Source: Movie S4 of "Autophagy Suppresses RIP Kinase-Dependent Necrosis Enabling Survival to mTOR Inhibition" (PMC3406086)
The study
The authors treat cultured human RCC lines with an mTOR inhibitor (CCI-779, temsirolimus), with chloroquine (CQ, which prevents lysosome acidification and so blocks the last step of autophagy), or with both, and test how the cells respond.

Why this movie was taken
It is one of 16 movies covering two VHL-mutant lines (RCC4 and A498), each with or without VHL re-expressed, under four conditions: normal growth, CQ, CCI-779, or both. This one is RCC4 with VHL, in 40 µM CQ plus 40 µM CCI-779. Single panel, grey-scale, no fluorescent marker described; it looks like phase contrast, but the paper names only an Olympus IX71 inverted microscope. One image every 10 min for about 30 h; the printed clock (h:mm:ss) runs from 0:00:00 to 29:50:00. The text at the top appears to be stage coordinates. When the drugs were added relative to the first frame is not stated. No scale is given.

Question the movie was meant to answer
How do the shape, attachment and number of RCC4 cells with VHL behave over 30 h with both drugs present, and if anything changes, when?

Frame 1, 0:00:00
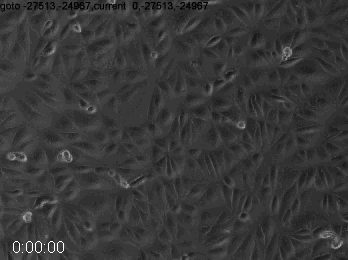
These RCC4 kidney carcinoma cells form a nearly continuous sheet, held flat by adhesions to the dish and by tension in their actin cytoskeleton. Most are spread thin, polygonal to spindle-shaped, and packed side by side, sometimes in fan-like arrays, so the population starts out attached and dense. Only about fifteen are rounded and bright-edged, singly or in pairs; rounding thickens a cell so that it refracts more light. These could be mitotic cells, which round up to divide, or dying or loosely attached ones, and a single frame cannot tell which.

Restored VHL should let the cells degrade HIF-α in normal oxygen, removing the constant hypoxia programme of the parent line. In other work, mTORC1 drives protein synthesis and growth while restraining autophagy; temsirolimus inhibits it, which slows growth and releases autophagy. Chloroquine raises lysosomal pH and hinders autophagosome-lysosome fusion [PMC7189491], so autophagosomes form but their cargo is not broken down. Together, the drugs probably push cells into a recycling pathway that cannot finish.

The movie tests whether the cells can stay spread and attached under that double load. Autophagy itself is not visible here. The sheet shows no widespread damage yet, but as the time of drug addition is unknown, this may not be an untreated baseline.

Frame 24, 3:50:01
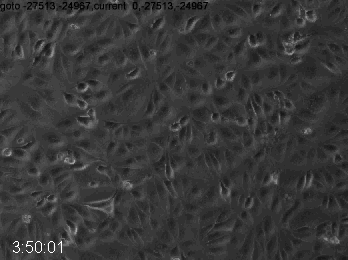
Scattered cells are starting to lose their spread shape, although most of the sheet stays attached and nearly continuous. The earliest case is near the right edge, where a spread cell collapses between 0:40 and 0:50 into a bright, lobed body that shrinks and never respreads, so single cells are already dying or losing adhesion. In the lower left, between about 2:00 and 3:10, a broad, thin cell draws in one edge and then another, leaving a triangle with inward-curved, bright sides and pointed corners, which then holds to 3:50. Such a shape suggests that a few adhesions still hold while actomyosin tension pulls in the membrane between them. Elsewhere, more cells have become short and thick with bright rims, often in small groups.

The round cell near the lower left loses its smooth rim by 0:40 and stays small and lumpy without dividing or respreading, so it is more likely dying or dead than mitotic. Another rounded cell, one of a pair at the left, flattens again by about 1:20, so not every rounded cell is lost.

Stress from blocked lysosomes plus mTOR inhibition could weaken adhesion, but this movie alone cannot separate that from crowding or handling.

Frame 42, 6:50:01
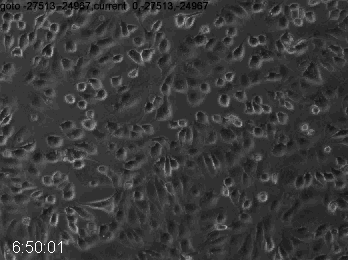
The sheet is now coming apart: cells across most of the field pull in their edges and thicken, and gaps open between former neighbours. The change builds gradually to about 5:20, then spreads faster, and is strongest in the upper and left regions, while many cells toward the bottom are still flat. Most contracted cells stay where they were, so they have lost spreading and contacts but probably not all attachment.

Near the right edge, one cell retracts by 4:21, is round by 4:50, and by 5:20 has shrunk to a small bright body that never respreads or divides. That suggests death, probably apoptosis-like. Another nearby rounds more slowly, over about two hours. So many cells rounding without obvious daughter pairs argues against mitosis.

The delayed acceleration makes initial handling a weaker explanation and fits accumulating drug stress. Lysosomal failure plus reduced protein synthesis could weaken adhesion turnover, but the mechanism is not visible. The triangular cell remains anchored, so the response is uneven.

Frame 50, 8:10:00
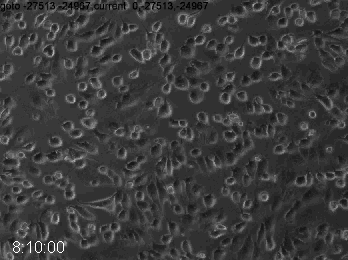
The cells keep losing spread area, and contraction now reaches the lower field, which was flatter before. Neighbours separate into short, thick bodies, mostly in place, so tension seems to be winning over adhesion without yet freeing many cells from the dish. In the upper centre, a cluster of three still-flat cells draws in gradually to compact, bright-edged bodies with bare dish around them. Some spindle cells in the lower centre remain elongated, and the anchored triangular cell at the lower left persists.

A taut triangular cell at the upper right takes another course: its edge turns ragged at 7:00, and by 7:10 its bright sides are gone, leaving a faint, grainy patch that stays put to 8:10. So sudden a loss of thickness, with no thin edge advancing afterwards, fits collapse of a cell whose membrane gave way better than respreading, although ruffling and flattening cannot be fully excluded. Just below it, another cell thickens into a bright-sided wedge between 7:40 and 8:10.

The small round cells on the right neither divide nor respread, fitting death. For most others, contraction alone does not show death; sustained stress from both drugs remains a plausible cause.

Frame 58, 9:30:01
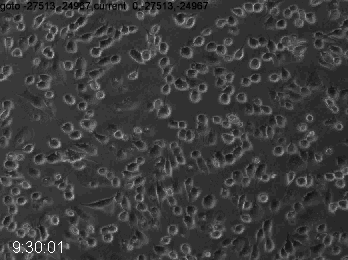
Contraction is now taking up much of the remaining sheet. In the lower right, flat cells that overlapped at 8:10 have drawn into short, separate bodies by 9:30. Near the right edge, one flat cell narrows by 8:20 and becomes a small bright body by 8:40 to 8:50, without respreading or dividing by 9:30. So quickly, this looks more like abrupt loss of adhesion, perhaps early death, than slow shrinkage. The upper-right wedge gains a second lobe at 8:20, where a faint cell had lain against its tip, and the two then shorten together; adjoining cells contracting explain this better than division.

The lower-left triangular cell loses its bright, taut sides from 8:40 and is now a dark, slender spindle with a faint margin, yet its corners have not moved. Its attachment points therefore hold while thickness and tension are lost, either by relaxation or because the cell is leaking. In the upper-left centre, a rounded cell loses its rim between 8:20 and 8:50, leaving a bright speck in a faint, grainy patch, and a small cell touching it is gone by 8:50. With no spread edge, collapse is likelier than respreading.

Most compact cells stay in place, suggesting residual attachment. Progressive drug stress fits, but contraction alone does not establish death or its mechanism.

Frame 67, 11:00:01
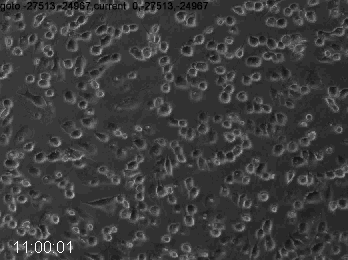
Contraction has slowed across most of the population, since few broad cells are left to shrink, and some already rounded cells now seem to be failing. In the centre, a bright round cell turns into a faint, grainy patch by about 10:40, and a large round cell lower down has already faded to a small granular remnant by 9:50. Losing the refractile rim without forming an obvious spread edge suggests membrane rupture and loss of cell contents, though flattening is possible.

Late contraction continues locally: at the left, a faint, flat cell condenses into a compact body still tethered by a tail, and flat cells at the lower right draw in. Near the upper right, a round cell becomes a broad oval by 9:41 but shows no separated daughters by 11:00, so division is unproven.

Most compact cells hold their positions, as does the lower-left spindle. Shape loss therefore precedes detachment, probably as drug stress accumulates unevenly between cells.

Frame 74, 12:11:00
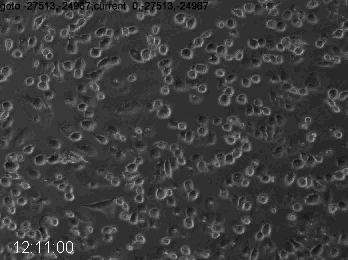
The population is moving from contraction toward failure of individual cells. In the right-centre, three neighbouring rounded cells lose their refractile bodies one after another: the first by 11:20, the middle one by 11:40, and the third by 12:11. Only grainy material or small specks remain, with no thin spread margin, which makes respreading less likely than in the earlier cases. Probably the plasma membrane ruptured and cytoplasm leaked out, so the cell no longer refracts light strongly; detachment could also explain those that nearly vanish.

Similar fading appears elsewhere. A broad oval cell in the upper right loses its bright rim without visible daughters, and an elongated cell at the upper left, still distinct at 12:00, is faint by 12:11. Each loss is quick compared with the hours of contraction before it, but cells fail at different times, so their tolerance of the stress probably differs. Most compact cells, and the lower-left spindle, remain in place. Accumulated drug stress fits, but the death pathway is not visible.

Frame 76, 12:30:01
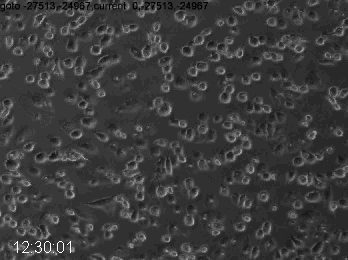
Individual cells keep failing against a largely static background: in these 20 minutes most contracted cells keep their place and shape, and there is no new wave of rounding. In the chain of rounded cells right of the centre, one small cell is still intact at 12:20, but by 12:30 only the small bright body that lay against it remains beside a gap, while the other neighbours barely change. Such an abrupt loss fits membrane collapse or fragmentation of a dying cell, though it could also have detached. Farther right, an oval cell has already lost much of its bright rim by 12:20 and stays dim, possibly an earlier stage of the same failure.

At the left, the elongated cell that had already faded by 12:11 becomes a grainy patch without regaining a clear edge, which favours collapse over respreading. Because adjacent cells do not fail together, each cell probably reaches its own tolerance limit under the shared drug stress. The lower-left spindle remains attached.

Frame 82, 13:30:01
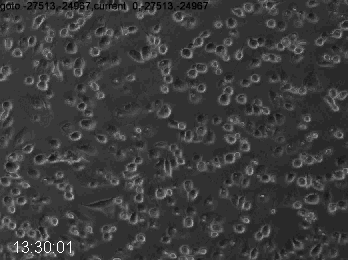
Cells are now failing in two visibly different ways. In the lower right, a faint, still-flat cell beneath some rounded ones seems to pull in abruptly: by 12:50 a broad, bright-edged body has formed and the dish below it is bare. It shrinks and turns knobbly by 13:00, and by 13:30 is a grape-like cluster. Abrupt contraction followed by blebbing looks apoptosis-like; in other cells, caspase cleavage of ROCK1 drives both [PMC8087448]. Two rounded cells lying against it are disturbed: the upper is tugged out of shape but is a smooth ring again by 13:10, while the lower one is no longer separate by 12:50, probably pulled into the contracting mass or detached.

By contrast, a nearby round cell dims at 12:40 and by 12:50 is a bright speck in a faint halo, without blebbing first, which fits membrane rupture. At the upper left, an elongated cell group also fades to grainy material.

The combined stress may therefore end in more than one death route, or in different stages of one. Most compact cells and the lower-left spindle stay in place.

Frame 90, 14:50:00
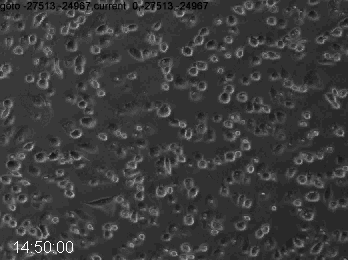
Most contracted cells hold their place and shape, but the blebbing cell in the lower right takes an unexpected turn. Its grape-like surface, still lumpy at 13:40, gives way by 14:00 to one rounded body, rimmed along its lower side, that persists with a grainy interior to 14:50. At least some lobes were therefore probably blebs still continuous with the cell rather than separate fragments. They may have merged as it swelled, as in secondary necrosis after apoptosis-like blebbing, or been pulled back in; it has not respread.

Slow contraction continues among the remaining elongated cells. At the left, a lumpy, tethered row resolves into more distinct compact bodies by 14:50, and near the right edge a faint cell becomes a well-defined slender spindle by 14:00. Right of the centre, a rounded cell keeps its bright rim until 14:40 but dims by 14:50, possibly the start of membrane failure.

Failure therefore remains staggered under the shared drug stress, while the lower-left spindle stays anchored.

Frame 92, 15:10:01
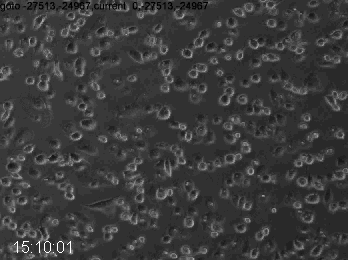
The system barely changes over these 20 minutes: most contracted cells keep their outline, bright rim and neighbours, and no new wave of rounding or loss appears. The few pixels of displacement are shared by the whole field, so they are not cell migration. Cells that hold the same spacing are probably still stuck to the dish or to one another, although this does not show that they are alive.

In the right-centre, the faint, grainy patches among the rounded cells neither regain a bright rim nor extend a thin margin, which mildly favours collapse over respreading. In a small cluster just below the centre, the upper cells look dimmer by 15:10; this may be another gradual failure, but it is too slight to call. The lower-left spindle stays anchored with its faint margin.

This pause fits staggered, cell-by-cell failure under the shared drug stress rather than a synchronous collapse.

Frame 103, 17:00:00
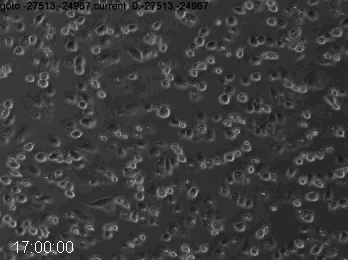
Membrane-level failure continues one cell at a time, with no new wave of contraction. In the centre, an elongated round cell keeps a bright rim until 15:50 but is dim, with a dark interior, by 16:00, and stays so. Higher up, a large round cell holds its size until 15:50, then becomes a smaller, angular body by 16:00. In a touching pair right of the centre, the upper cell fades by 16:40 while its partner stays refractile. By 17:00 a cell in the chain below has dwindled from a full ring to a small bright body.

Hours of stable rounding followed by loss within 10 to 20 minutes suggests a threshold. Fading probably means a leaky membrane and lost cytoplasm, while shrinkage fits condensation or fragmentation, or detachment that leaves a remnant. That touching cells fail separately favours individual tolerance over a locally spreading injury. No failed cell clearly respreads, and the lower-left spindle persists.

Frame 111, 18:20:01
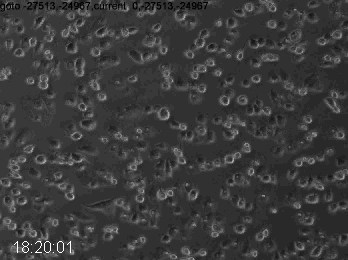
More rounded cells fail singly, and there is still no second wave of contraction. In the lower right, a round cell beside a wedge-shaped neighbour keeps its full bright rim until 17:50, then is dim by 18:10 and stays so, while the neighbour remains refractile. In the chain just above, a broad cell keeps its size until 18:10 but is a smaller round body by 18:20. In the upper right, an elongated row has shortened by 17:40, leaving a compact body beside a gap. Dimmer, grainier cells also appear in the lower centre, and an elongated group at the left edge has faded by 18:20.

Fading again suggests a leaking membrane; the two size losses could be condensation, fragmentation or partial detachment. Because faded bodies mostly stay in place, the number of cells still on the dish would overestimate the number alive. The refractile pool thus shrinks slowly under probable drug stress, without visible replacement by division or respreading. The lower-left spindle persists, though its viability is unknown.

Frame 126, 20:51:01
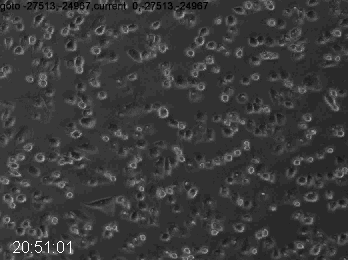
The contracted population stays largely in place, with a few more single-cell failures over two and a half hours and no new wave of rounding. In the right-centre, one of two neighbouring round cells keeps its bright rim until 20:20 but is dim and dark inside by 20:51, while the other stays refractile. In the lower right, a wedge-shaped cell shortens into a small round body by 19:10, then fades by 19:41 and does not recover. That sequence suggests condensation followed by a leaky membrane, so shrinkage and fading can be successive stages in one cell rather than separate death routes.

At the end of a nearby chain, a faint cell becomes compact and bright-rimmed by 18:40 and stays so. It probably contracted late, so regaining refractility need not mean recovery.

The lower-left cell remains anchored with a thin triangular margin. Slow, uneven loss without visible division or clear respreading still fits sustained drug stress; the bright-rimmed cells may not all be alive.

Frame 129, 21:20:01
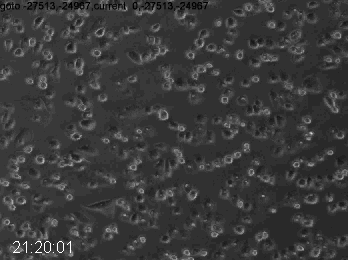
Failure continues cell by cell over this half hour, while most contracted cells keep their place and outline. In the right-centre, a loose, lobed cluster draws together by 21:10 and is a smaller, brighter, knobbly group at 21:20. This suggests condensation or fragmentation of dying cells, although a shift of loosely attached neighbours against each other could look similar. In the short chain below it, one round cell loses its clear ring by 21:10 and is irregular and lower by 21:20, while the cells at either end of the chain stay round and refractile. In the upper left, an adjoining pair of bright-rimmed cells also dims, which probably reflects leaking membranes.

No cell clearly respreads or divides, and the lower-left cell keeps its thin triangular margin. Neighbours under the same drugs still fail at different times, which again favours individual tolerance limits over a spreading injury, but the death pathway is not visible.

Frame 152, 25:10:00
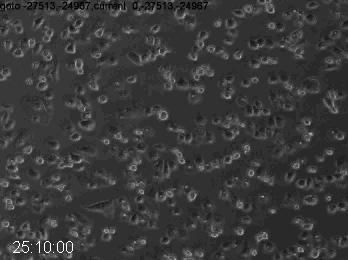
The refractile population keeps shrinking one cell at a time, with no new wave of rounding over nearly four hours. In the right-centre, a rounded cell holds a full bright ring until at least 22:41, but by 23:20 is lower, irregular and dim, and stays so to 25:10. Just below it, the one bright cell in a small cluster becomes dark-centred like its neighbours by 23:20. In the nearby chain, a large ring has faded by 22:41 while other members remain bright. Lasting loss of the rim without respreading again favours leaky membranes.

Above these cells, a loose group stays separate until 24:30, then is a tighter, knobbly clump by 25:10, perhaps from late contraction, blebbing or passive shifting of loosely held bodies. Near the upper right, the faint, grainy patch left when a triangular cell lost its rim near 7:10 has a rounder, clearer outline. It is probably a swollen remnant of a dead cell, since no thin edge advances from it, but partial spreading cannot be excluded.

Most bodies, bright or faded, stay in place, as does the lower-left triangular cell. Attachment thus outlasts refractility, consistent with uneven death under sustained drug stress.

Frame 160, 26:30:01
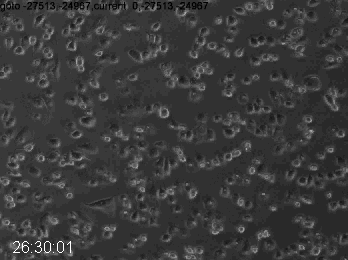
Two neighbouring cells in the lower right fail in different ways, while most of the contracted population holds its place and shape. A broad oval cell still has a full bright rim at 25:10, looks lower and uneven by 25:20, and by 25:41 is a narrow, slanted body that persists to 26:30. So quick a loss of size suggests collapse or condensation of a dying cell, although part of a two-cell group detaching could leave a similar remnant.

Above it, a compact round cell dims by 25:41 and becomes a wider, duller ring that stays dull. Dimming with widening fits swelling and a leaky membrane; slight flattening is possible, but no thin spread margin forms. The adjacent cell keeps its bright rim, again pointing to individual tolerance under the shared drug stress.

The faint, broad cell near the upper right keeps its rounded outline without extending an edge, which mildly favours swelling over respreading. The lower-left triangular cell remains anchored.

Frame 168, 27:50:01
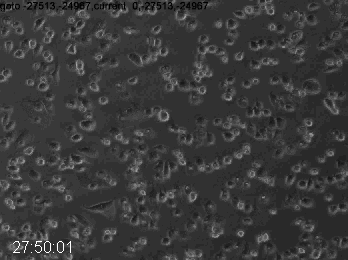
Most contracted cells still hold their place, but a few show that attachment can keep failing locally after rounding. In the chain right of the centre, two touching bodies, one of them elongated, stay together until 27:10. By 27:20 the elongated one is a shorter, rounder body nearer the end of the chain, leaving a gap. This probably means a last contact or tether gave way and the cell recoiled; condensation of a dying cell could also shorten it. The earlier contact makes division a poor fit.

Above the centre, a rounded cell set apart from a small cluster moves toward it between 27:20 and 27:40 and touches it at 27:50, beyond the small shift shared by the field. Residual tension could pull it there, but so could passive slippage of a loosely held, perhaps dead, cell, so this is not proof of active migration.

No new wave of rounding and no clear respreading appear, and the lower-left triangular cell remains anchored, so the drug-stressed population persists mainly as contracted bodies of uncertain viability.

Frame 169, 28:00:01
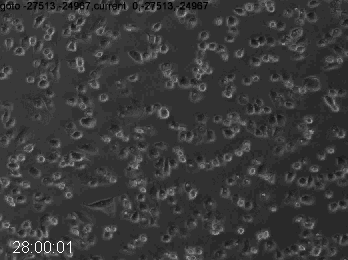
The system does not visibly change over these ten minutes. The contracted cells keep their outlines, neighbours and spacing, and the small displacement is shared by the whole field, so it is not migration. In the chain right of the centre, the bodies stay in the same order and the gap left by the recoiled cell does not close. Dim, dark-centred cells beside it regain no bright rim and extend no thin margin, which still mildly favours leaky, failed cells over recovering ones. Slight differences in rim brightness between the two frames are too small to count as new failures.

The lower-left triangular cell remains anchored. This stillness shows that residual attachment persists late under both drugs, but it cannot separate living cells from dead ones that are still stuck down. Failures are sparse enough by now that a ten-minute window can easily contain none.

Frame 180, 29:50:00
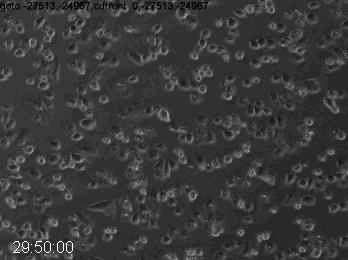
Contacts and shapes are still being remodelled late in the drug exposure, while most contracted cells stay in place. Above the centre, the rounded cell that had reached the small cluster at 27:50 comes away from it by 28:20 and moves back toward the row above, so the contact lasted less than half an hour. By 28:40 the lower cluster is compact and the upper cells form a separate curved row, probably because a weak contact gave way and tension in the row, or passive slippage, drew the bodies apart.

In the centre, a large bright round cell gains a corner by 28:40 that is sharper by 29:00 and persists. A local adhesion, tether or small protrusion could pull it out; no thin margin forms, so this is not clear respreading. At the upper left, a bright elongated cell keeps its rim to 29:10 but is dim and irregular by 29:30, consistent with membrane failure.

Over 30 h, the sheet therefore lost its spread shape mainly by about 10 h, then failed cell by cell without clear division. Many bodies, including the lower-left triangular cell, remain attached, so attachment alone cannot measure survival. In companion movies of this line, cells stay a spread sheet for 30 h untreated or in chloroquine alone, and mostly spread in CCI-779 alone, so the combination is the likely cause.

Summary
RCC4 cells with VHL begin as a nearly continuous, spread sheet, held flat by adhesion and cytoskeletal tension. From other work, CCI-779 inhibits mTORC1, slowing growth and releasing autophagy, while chloroquine blocks lysosomal breakdown. Together they probably trap cells in recycling they cannot complete; neither autophagy nor mTOR activity is visible here.

A single cell collapses by 0:50, and scattered cells retract by 2:00–3:50. Contraction spreads faster after about 5:20, reaches the lower field by 8:10, and has replaced most of the sheet with compact, bright-rimmed cells by about 10:00. Tension has then apparently overcome adhesion without freeing most cells from the dish.

A slower phase follows. A few cells already fail at 7:10–8:50; from about 10:00 failure dominates, as single cells fade, shrink or bleb, often within 10–20 minutes after hours of stable rounding. Fading probably reflects leaky membranes, and shrinkage condensation or partial detachment. Failures become sparser after about 24 h, and a few contacts still give way after 27:00. No clear division or sustained late respreading is seen, and many bodies remain attached at 29:50.

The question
The movie answers most of this. It is clear on shape: cells are spread at 0:00:00, retract mainly between about 4 and 10 h, and are mostly compact at 11:00:01, with little recovery through 29:50:00. Attachment weakens but is not generally lost: many bodies keep their positions from 11:00:01 through 15:10:01 and 21:20:01 to 29:50:00. Number is less clear. The area of bright rims falls by about 30% from its peak near 10 h to about 24 h, then levels off, and no division is evident, but faded bodies stay on the dish and the crowded starting sheet is hard to count, so living cells cannot be numbered.

The companion movies make the combination the likely cause. The same line stays a spread, crowded sheet for 30 h untreated or in chloroquine alone, and in CCI-779 alone most cells remain spread, with only local retraction late. Each is one field, and the time of drug addition is not known, so the true delay is not established.

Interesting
1. Rounding and apparent membrane failure are separated by hours in many cells. Contracted cells may stay alive, perhaps rescuable, until a threshold is crossed. The delay is fairly certain, viability is not. Test: image a membrane-impermeant DNA dye with a caspase reporter, and wash out the drugs at 6, 11 and 16 h.

2. Touching cells fail at different times, as in the pair at 16:40, and so do neighbours, as at 20:51. Individual tolerance, perhaps from differing lysosome load, drug uptake or VHL level, could explain this better than injury spreading through contacts. The asynchrony is well supported, its cause is a guess. Test: track single cells with lysosome and autophagosome reporters, stain for VHL afterwards, and compare sister cells.

3. The lower-left cell keeps a thin triangular margin to 29:50 while nearly all others round. Its bright sides fade from 8:40, as in failing cells, and its corners then barely move for 20 h, which leans toward a dead cell stuck down rather than a resistant one. Its persistence is certain, its viability is not. Test: combine a viability dye with a live focal-adhesion marker, then check regrowth after washout.

4. In the companion movie of RCC4 without VHL under both drugs, many cells are still spread at 11 h and the sheet breaks into clumps more gradually, over 20–30 h. VHL might speed the contraction, or the fields may differ in density or drug timing; one field each cannot decide. Test: repeat both lines side by side at matched density, with drugs added on the microscope.

